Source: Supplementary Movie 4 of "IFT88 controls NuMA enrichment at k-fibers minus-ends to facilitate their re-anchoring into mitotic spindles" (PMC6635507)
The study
The authors ask whether IFT88, an intraflagellar transport protein best known from cilia, has a role at the mitotic spindle in cultured LLC-PK1 (pig kidney) cells. They use laser cutting of microtubules, drug washout and IFT88 depletion.

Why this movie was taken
It is the live version of the nocodazole washout test. Nocodazole depolymerises microtubules; cells were then washed in cold PBS, put in cold medium and placed in a 37 °C chamber for imaging. The cells express GFP-α-tubulin (microtubules; green) and mCherry-H2B (chromosomes; red). Left panel: control siRNA. Right panel: IFT88 siRNA. The label "Nocodazole washout" is printed on the opening frame. Spinning-disk confocal; each frame is a maximum projection of 11 planes over 10 µm. The methods give one image every 15 s; 120 frames would be about 30 min if none were dropped. No clock or scale bar is visible in the first and last frames.

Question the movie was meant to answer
After nocodazole is removed, how do the microtubules and chromosomes organise over time, and does this differ between control and IFT88-siRNA cells?

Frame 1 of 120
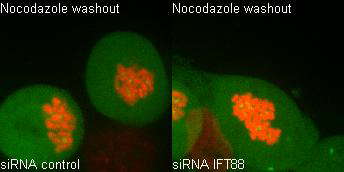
These pig kidney cells are stopped in mitosis without a spindle, their tubulin held almost entirely as free subunits. GFP-α-tubulin fills the cytoplasm as an even haze, with no fibres or paired poles, and H2B marks condensed chromosomes bunched in lumpy masses. The two control cells are rounded, one with an off-centre, band-like mass. The central IFT88-siRNA cell is less round and its chromosomes form an irregular clump; neighbours on either side are cut off by the panel edges. Faint tubulin specks lie over the chromosomes, clearest in the IFT88-siRNA cell; they may be early nucleation at kinetochores or chromatin, or drug-resistant remnants. One compact tubulin spot already shines in the lower-right IFT88-siRNA neighbour and a weaker one near the central cell's edge, both away from chromosomes, as expected of centrosomes that are the first to regrow microtubules.

Normally, centrosomes, chromatin and existing microtubules all nucleate new microtubules, which motors and crosslinkers gather into two poles while kinetochores capture fibres and align the chromosomes. Nocodazole binds tubulin and blocks polymerisation, and cold also favours disassembly, so washing and warming should restart assembly from nearly nothing. Unattached kinetochores probably keep the checkpoint on, holding the cells in mitosis.

The test is whether cells depleted of IFT88, which in earlier work acted with dynein to move peripheral microtubule clusters to spindle poles [PMC7271317], can still nucleate microtubules, gather them and align chromosomes. The starting shapes and spot positions already differ between cells, so they cannot yet be credited to IFT88 loss.

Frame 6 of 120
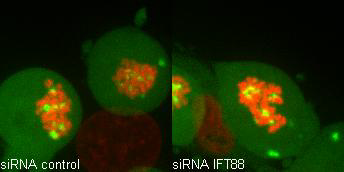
Microtubule assembly has restarted in both conditions, at several sites among the chromosomes and at outlying spots, but without two dominant poles. In about 75 s at the stated rate, the faint tubulin specks of the lower control cell and the central IFT88-siRNA cell brighten steadily in place into distinct foci. This growth argues against inert remnants, although surviving stubs could still act as seeds. The likely sources are nucleation at kinetochores and chromatin, where RanGTP is known to promote assembly, plus centrosomes; tubulin alone cannot separate these.

The outlying foci grow at least as fast. Those at the central IFT88-siRNA cell's edge and in its lower-right neighbour each become about fourfold brighter, so they are active nucleation sites and probably centrosomes. A third, faint and diffuse spot also appears just beside the central cell's chromosomes. That cell's chromosomes split into clearer lobes around about four foci, probably because short microtubules are being gathered by motors and are pulling on attached chromosomes. The upper control cell lags, with only weak foci on its chromosomes, but a tubulin spot brightens near its edge, possibly a displaced centrosome.

Starting assembly therefore does not visibly fail after IFT88 depletion, and the two control cells differ as much as the conditions do. No cell has a bipolar spindle yet.

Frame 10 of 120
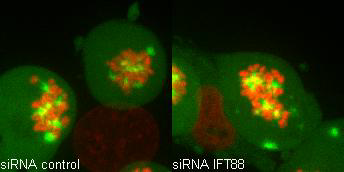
Microtubule assembly is now speeding up and shifting from isolated foci to larger clusters in both conditions, roughly a minute later at the stated rate. In the lower control cell, two clusters now stand out at opposite ends of the chromosome mass, with others still inside it. They could become poles, but no bipolar array joins them.

The upper control cell is catching up: short tubulin streaks appear among its chromosomes, and its peripheral spot enlarges and moves off the cell edge to meet the mass. This fits a centrosome whose new microtubules are being captured and pulled in, probably by dynein, though no centrosome marker confirms it.

The IFT88-siRNA foci also grow and broaden, with chromosomes arranged around them like petals, as expected if kinetochores face the foci and arms point outward. The foci remain scattered, but so do several in control, so no IFT88-specific gathering defect can be claimed. The bright streak at this cell's edge barely changes and may lie outside the forming spindle.

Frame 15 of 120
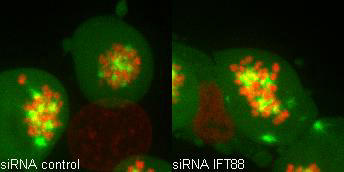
The microtubules are now lengthening into fibres and starting to rearrange the chromosomes, about 75 s on at the stated rate. The cytoplasmic tubulin haze is now nearly a fifth dimmer than at the start in both conditions, as expected if free subunits are being built into polymer, although bleaching may contribute. In the lower control cell, the upper cluster sends fine fibres toward a lone chromosome, which moves farther from the mass. Growing plus ends or chromokinesins on its arms could push it outward, though attachment to another microtubule could also pull it. Several clusters persist between the two end clusters, so pole gathering is incomplete.

In the upper control cell, the peripheral spot merges into the chromosome mass, supporting its capture, and chromosomes settle into a rosette around a brighter central tubulin network. This could be a temporary monopolar array, or a spindle seen end-on.

The IFT88-siRNA cell's foci consolidate into two broad clusters along the elongated mass, with chromosomes spread around them; short-range gathering therefore still works. Its faint spot beside the chromosomes flares for a single frame and fades again, more like an aster moving through the imaged depth than growth. In its lower-right neighbour, the outlying spot grows short rays, probably a centrosomal aster. No cell shows a clear bipolar spindle yet.

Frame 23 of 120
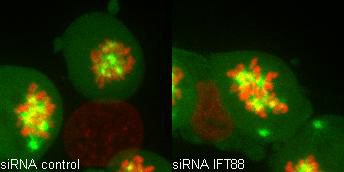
The microtubules are now capturing chromosomes and bringing strays in. Over about 2 min at the stated rate, the lone chromosome in the lower control cell reverses, stretches toward the upper tubulin cluster that had sent fibres its way, and rejoins the mass. The quick start and directed path suggest its kinetochore was captured and pulled in, probably by dynein, so any outward push was temporary. The focus at the opposite end stays compact just outside the chromosomes, with faint fibres toward them, as expected of a centrosomal pole. Internal clusters begin to blend, but no clear second pole has formed.

In the upper control cell, tubulin concentrates at the centre of the chromosome ring, still either monopolar or end-on.

The IFT88-siRNA clusters broaden and partly join, with chromosomes projecting outward. The faint spot beside this cell's chromosomes comes to lie against them and can no longer be told from the main tubulin, so one outlying focus appears to be gathered in about as soon as in control. The bright focus near the cell edge becomes more compact and drifts inward, but stays apart, as does its neighbour's. If these are centrosomes, the more distant ones may simply have farther to travel, and too few cells are visible to blame IFT88 loss.

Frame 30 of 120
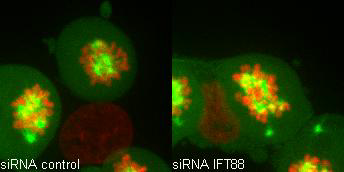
The spindle-forming microtubules are now being gathered more tightly, and the chromosomes are drawn closer around them, without yet settling on two poles. Over about 105 s at the stated rate, the upper control cell's separate central clusters blend into one network, and a chromosome projecting from its ring is drawn in. The other arms still point outward, as expected if kinetochores face the tubulin. A second cluster persists at the ring's rim, so a single monopolar array is less likely.

The lower control mass becomes rounder, with its terminal focus still beside the chromosomes.

The IFT88-siRNA cell's projecting chromosomes are also drawn in, so kinetochore capture and local gathering continue. Its separate focus shrinks to a compact spot with short rays, supporting a centrosomal aster. It keeps edging toward the chromosomes, and by the end a faint fibre lies between them, but neither it nor its lower-right neighbour's aster has joined its mass. A left-hand neighbour, now more visible, also has strong tubulin among its chromosomes and a small focus outside. This hints at slow centrosome integration after IFT88 depletion, but proves no defect.

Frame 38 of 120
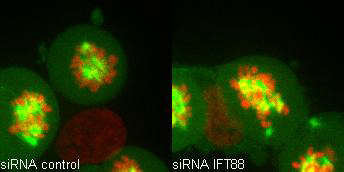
The microtubule clusters are now linking up with the outlying foci, in both conditions. Over about 2 min at the stated rate, the lower control cell's terminal focus joins the nearest internal cluster, and its tubulin resolves into two main masses with a band of chromosomes between them. This is its closest approach yet to bipolarity, probably through motor-driven clustering around a centrosome. In the upper control cell, the rim cluster tightens but stays distinct from the central network, so it could be a second pole.

In the central IFT88-siRNA cell, a chromosome extends from the mass toward the separate aster within about 45 s, then stalls beside it. The quick, directed move suggests that astral microtubules captured its kinetochore and pulled it poleward, although a push from the mass is possible. This aster can therefore probably engage chromosomes, weakening the idea that it is simply disconnected. The left-hand neighbour's small focus now abuts its chromosomes, while the lower-right neighbour's aster stays apart. Integration is uneven among the IFT88-siRNA cells, and their main tubulin masses are not yet clearly bipolar.

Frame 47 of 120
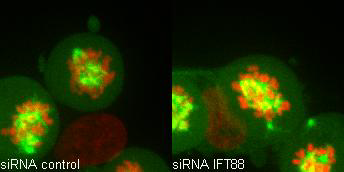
The spindle-forming microtubules are integrating their outlying foci further, with control cells nearer to defined poles. Over about 135 s at the stated rate, the lower control cell's terminal focus broadens and fuses with its neighbouring cluster. Fine fibres also emerge beyond the opposite end of the chromosomes, and one runs along their flank, suggesting longer microtubules are now spanning the mass. In the upper control cell, the rim cluster does not gain tubulin, but it stands clearer of the chromosomes and sits slightly farther out, about a tenth farther from the opposite tubulin mass, which strengthens the case for a second pole.

In the central IFT88-siRNA cell, the chromosome beside the separate aster returns to the mass within about 45 s, so that engagement was brief: its attachment probably released, or pulling from the main array won. The aster still grows rays and itself moves closer to the chromosomes, perhaps drawn in by dynein on captured microtubules. The lower-right neighbour's aster remains detached. Integration in the central cell therefore looks slow rather than absent, though with so few cells, starting centrosome position could explain the lag as well as IFT88 loss.

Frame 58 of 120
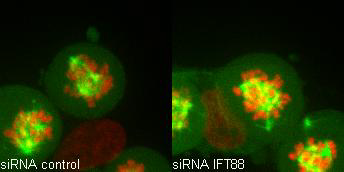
Microtubules are now growing long enough to link separate arrays, but neither condition has settled into a clear bipolar spindle. Over about 165 s at the stated rate, the upper control cell's rim cluster stays joined to the central network by tubulin strands and sits slightly farther from it, while the chromosome ring loosens on one side. This looks like the start of a spindle axis, probably because motors slide and crosslink overlapping fibres. In the lower control cell, the broad pole persists, but the array at the opposite end loses much of its tubulin and breaks up, so the earlier two-mass layout was not stable. A small tubulin spot then appears beyond that side of the chromosomes by the end. It may be the second centrosome, but it is too new and faint to call a pole.

The central IFT88-siRNA cell's chromosomes pack into a rounder rosette, while its aster lengthens toward them until a continuous tubulin strand links it to the main array, without drawing it in yet. The lower-right neighbour's aster extends clearer, longer rays yet remains detached. Microtubule growth and even linkage are therefore evident after IFT88 depletion; what still lags is transport inward, with starting position remaining an alternative explanation.

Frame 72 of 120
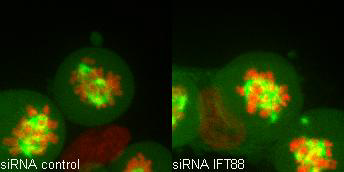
The lower control cell is now building a second pole. Over about 3.5 min at the stated rate, the faint spot beyond its chromosomes first gains fine fibres toward them, then moves to the mass within about 75 s, and a broad tubulin cluster builds there opposite the first pole. This supports the spot as the second centrosome, probably drawn in by motors on captured microtubules. Two chromosomes now project beyond this new pole, so alignment lags behind pole formation.

In the upper control cell, the strands between the rim pole and the central network resolve into fibres, tubulin concentrates at the far end, and the axis lengthens by nearly a fifth, as expected when sliding motors push two poles apart. A third bright focus persists and one chromosome lies beyond the rim pole, so bipolarity is incomplete.

The central IFT88-siRNA cell's aster shortens and docks against the chromosome mass, confirming slow rather than absent integration, but its main tubulin stays in several clusters. The lower-right neighbour's aster loses its visible rays and remains detached, so its earlier growth was not sustained. Whether IFT88 loss causes this lag remains open.

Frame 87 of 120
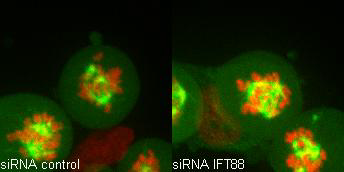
The lower control cell now settles into two poles, while the upper control cell is still gathering a third focus and the central IFT88-siRNA cell absorbs its aster without gaining a clear axis. Over about 3.75 min at the stated rate, the upper control cell's third focus stays bright but closes about a third of its distance to the rim pole, as expected if motors are clustering minus ends toward one pole. Chromosomes still lie beyond both poles, and the one behind the rim pole moves farther from it, perhaps pushed by polar microtubules, so congression lags. In the lower control cell, the last internal focus disappears within about a minute, leaving two broad tubulin clusters with a chromosome band between them. Chromosomes still cap the newer pole on its outer side, so they have not congressed.

The central IFT88-siRNA cell's docked aster merges within about 75–105 s, then broadens among the chromosomes. Its tubulin remains a rounded network ringed by chromosomes, now with three foci, so aster capture alone has not produced bipolarity. The lower-right neighbour's aster dims by about a third and stays detached as its chromosome mass reshapes. This strengthens the case for poorer pole organisation after IFT88 depletion, but viewing angle and few cells still limit it.

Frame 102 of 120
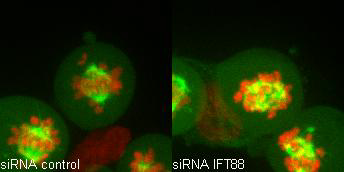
The upper control cell now forms a recognisable bipolar spindle. Over about 3.75 min at the stated rate, its third focus closes on the former rim pole within the first 75–120 s, making one broad, still double, upper pole opposite a sharper lower one, and most chromosomes gather into a band between them. This fits dynein-type clustering of minus ends completing the pole while kinetochores become linked to both sides, so congression is catching up. One chromosome still lies behind each pole; the one behind the former rim pole shifts sideways around it without getting nearer the cell edge, so alignment is incomplete and the checkpoint probably remains on. The lower control cell draws in a projecting chromosome and keeps its two broad tubulin masses, but sharpens less.

In the central IFT88-siRNA cell, the tubulin bulge at the mass's edge is absorbed, leaving a network of about three foci ringed by chromosomes. Microtubules are abundant, so what lags is pole organisation. The lower-right neighbour's aster approaches its chromosomes over about 2 min, then stalls beside them as a chromosome extends alongside. It is therefore late to integrate, not permanently detached. An end-on view could still hide an axis.

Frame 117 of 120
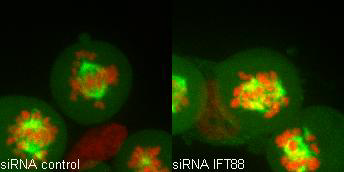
The control spindles now hold two-pole axes, but the microtubules are still failing to centre every chromosome. Over about 3.75 min at the stated rate, the upper control cell's double upper pole becomes a single focus within about a minute and its central band tightens, yet more chromosomes collect behind the upper pole and one stays behind the lower. These are probably attached to one pole or pushed out along polar microtubules, so bipolarity has come before full congression. The lower control cell's tubulin masses stand out more clearly either side of its chromosome band. A third, partly visible control cell keeps one central focus in a chromosome rosette, so control recovery is not uniform, unless that spindle is seen end-on.

In the lower-right IFT88-siRNA cell, the aster stays compact for about 105 s, then stretches into a streak reaching the main array, probably as linking microtubules are captured. The central IFT88-siRNA cell's chromosomes shift over its tubulin and uncover a focus at the mass's edge that was already there, so about three foci persist and no clear axis forms. Delayed pole organisation still fits better than failed nucleation.

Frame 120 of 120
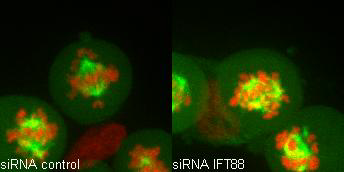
The lower control cell's spindle sharpens a little in these last 45 s or so at the stated rate, while the other cells mostly hold their organisation. Its chromosomes gather into a clearer band between the two tubulin masses, as expected if more kinetochores are linking to both poles, but a few still project past the upper pole. The upper control cell keeps its two poles, with chromosomes stranded behind each. No cell enters anaphase, consistent with an active checkpoint.

In the central IFT88-siRNA cell, chromosomes slide back over the focus at the mass's edge, but its tubulin stays. The chromosomes still ring a roughly three-focus array that has not reduced to two poles, and the lower-right neighbour's former aster stays beside its main array.

Overall, microtubules regrow in both conditions, but the two best-viewed control cells organise poles sooner. That fits a role for IFT88 in gathering microtubules, though few cells, starting geometry and viewing angle keep it unproven here.

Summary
Mitotic cells build spindles by nucleating microtubules at chromosomes, kinetochores and centrosomes, then using motors and crosslinkers to gather them into two poles while kinetochores capture fibres. Here, tubulin begins as a diffuse haze around condensed chromosomes. Within about 1–3.5 min (times at the stated rate), both conditions regrow several foci among the chromosomes, bright outlying foci, probably centrosomal, grow several-fold, and the haze dims by nearly a fifth as polymer forms. Chromosomes then arrange around the foci, which enlarge and partly merge. By about 11.5 min, the upper control cell has a distinct rim cluster and the lower one a broad pole, while asters in two IFT88-siRNA cells remain separate. The lower control cell's opposite array breaks up, then rebuilds as a second pole by about 18 min; the upper control cell's third focus closes on one pole, giving a recognisable bipolar spindle by about 25 min. The central IFT88-siRNA cell's aster drifts inward, is linked by about 14 min and absorbed by about 21.5 min, yet the cell keeps a rounded array of about three foci. Its lower-right neighbour's aster joins nearly 29 min in. No cell enters anaphase by about 30 min.

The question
The movie answers partly. Microtubules regrow at chromosomes in both conditions by frames 6–15, so IFT88 depletion does not visibly block nucleation. Control foci reduce to two-pole axes by frames 72–106, and the upper cell's chromosome mass goes from nearly round to a band about twice as long as wide, though some chromosomes remain unaligned at frame 120. The IFT88-siRNA cells keep outlying asters longer (frames 47–87), and the central cell still has about three foci and no clear axis at frame 120, with a nearly round chromosome ring. This fits delayed pole organisation and alignment, and earlier work in which IFT88 with dynein moved peripheral microtubule clusters to poles [PMC7271317] and NuMA brought dynein activity to microtubule minus ends [PMC5706958]. However, few cells are visible, a third control cell also lacks an evident axis, starting geometry differs, one near outlying spot in the central IFT88-siRNA cell was gathered by about frame 23, and an end-on spindle could look multi-focal.

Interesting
Late asters still interact with chromosomes. In the central IFT88-siRNA cell, a chromosome moved to the separate aster and returned (frames 30–47), and a tubulin strand linked aster and array (frames 50–58) well before the aster was absorbed. Capture may work while inward transport is weak. Confidence is low to moderate; a centrosome marker, kinetochore marker and dynein inhibition with IFT88 rescue would test it.

Bipolarity precedes congression in control. Chromosomes remain behind both poles of the upper cell through frame 120, suggesting single-pole attachment or outward pushing. I am confident of their position, but not of the cause. Longer imaging with kinetochore and Mad2 markers, plus CENP-E or chromokinesin inhibition, could separate these.

Cell shape recovers during spindle assembly in both conditions. The central IFT88-siRNA cell starts elongated and is nearly round by frame 47; the upper control cell is slightly drawn out around frames 15–23 and rounds up by about frame 30, and it carries a small surface bleb from the first few frames. Rewarming may restore cortical actomyosin tension, or spreading may have differed beforehand. Confidence is moderate for the shape change and low for its cause; myosin imaging, a cold-only control and spindle assembly in confined cells would test it.

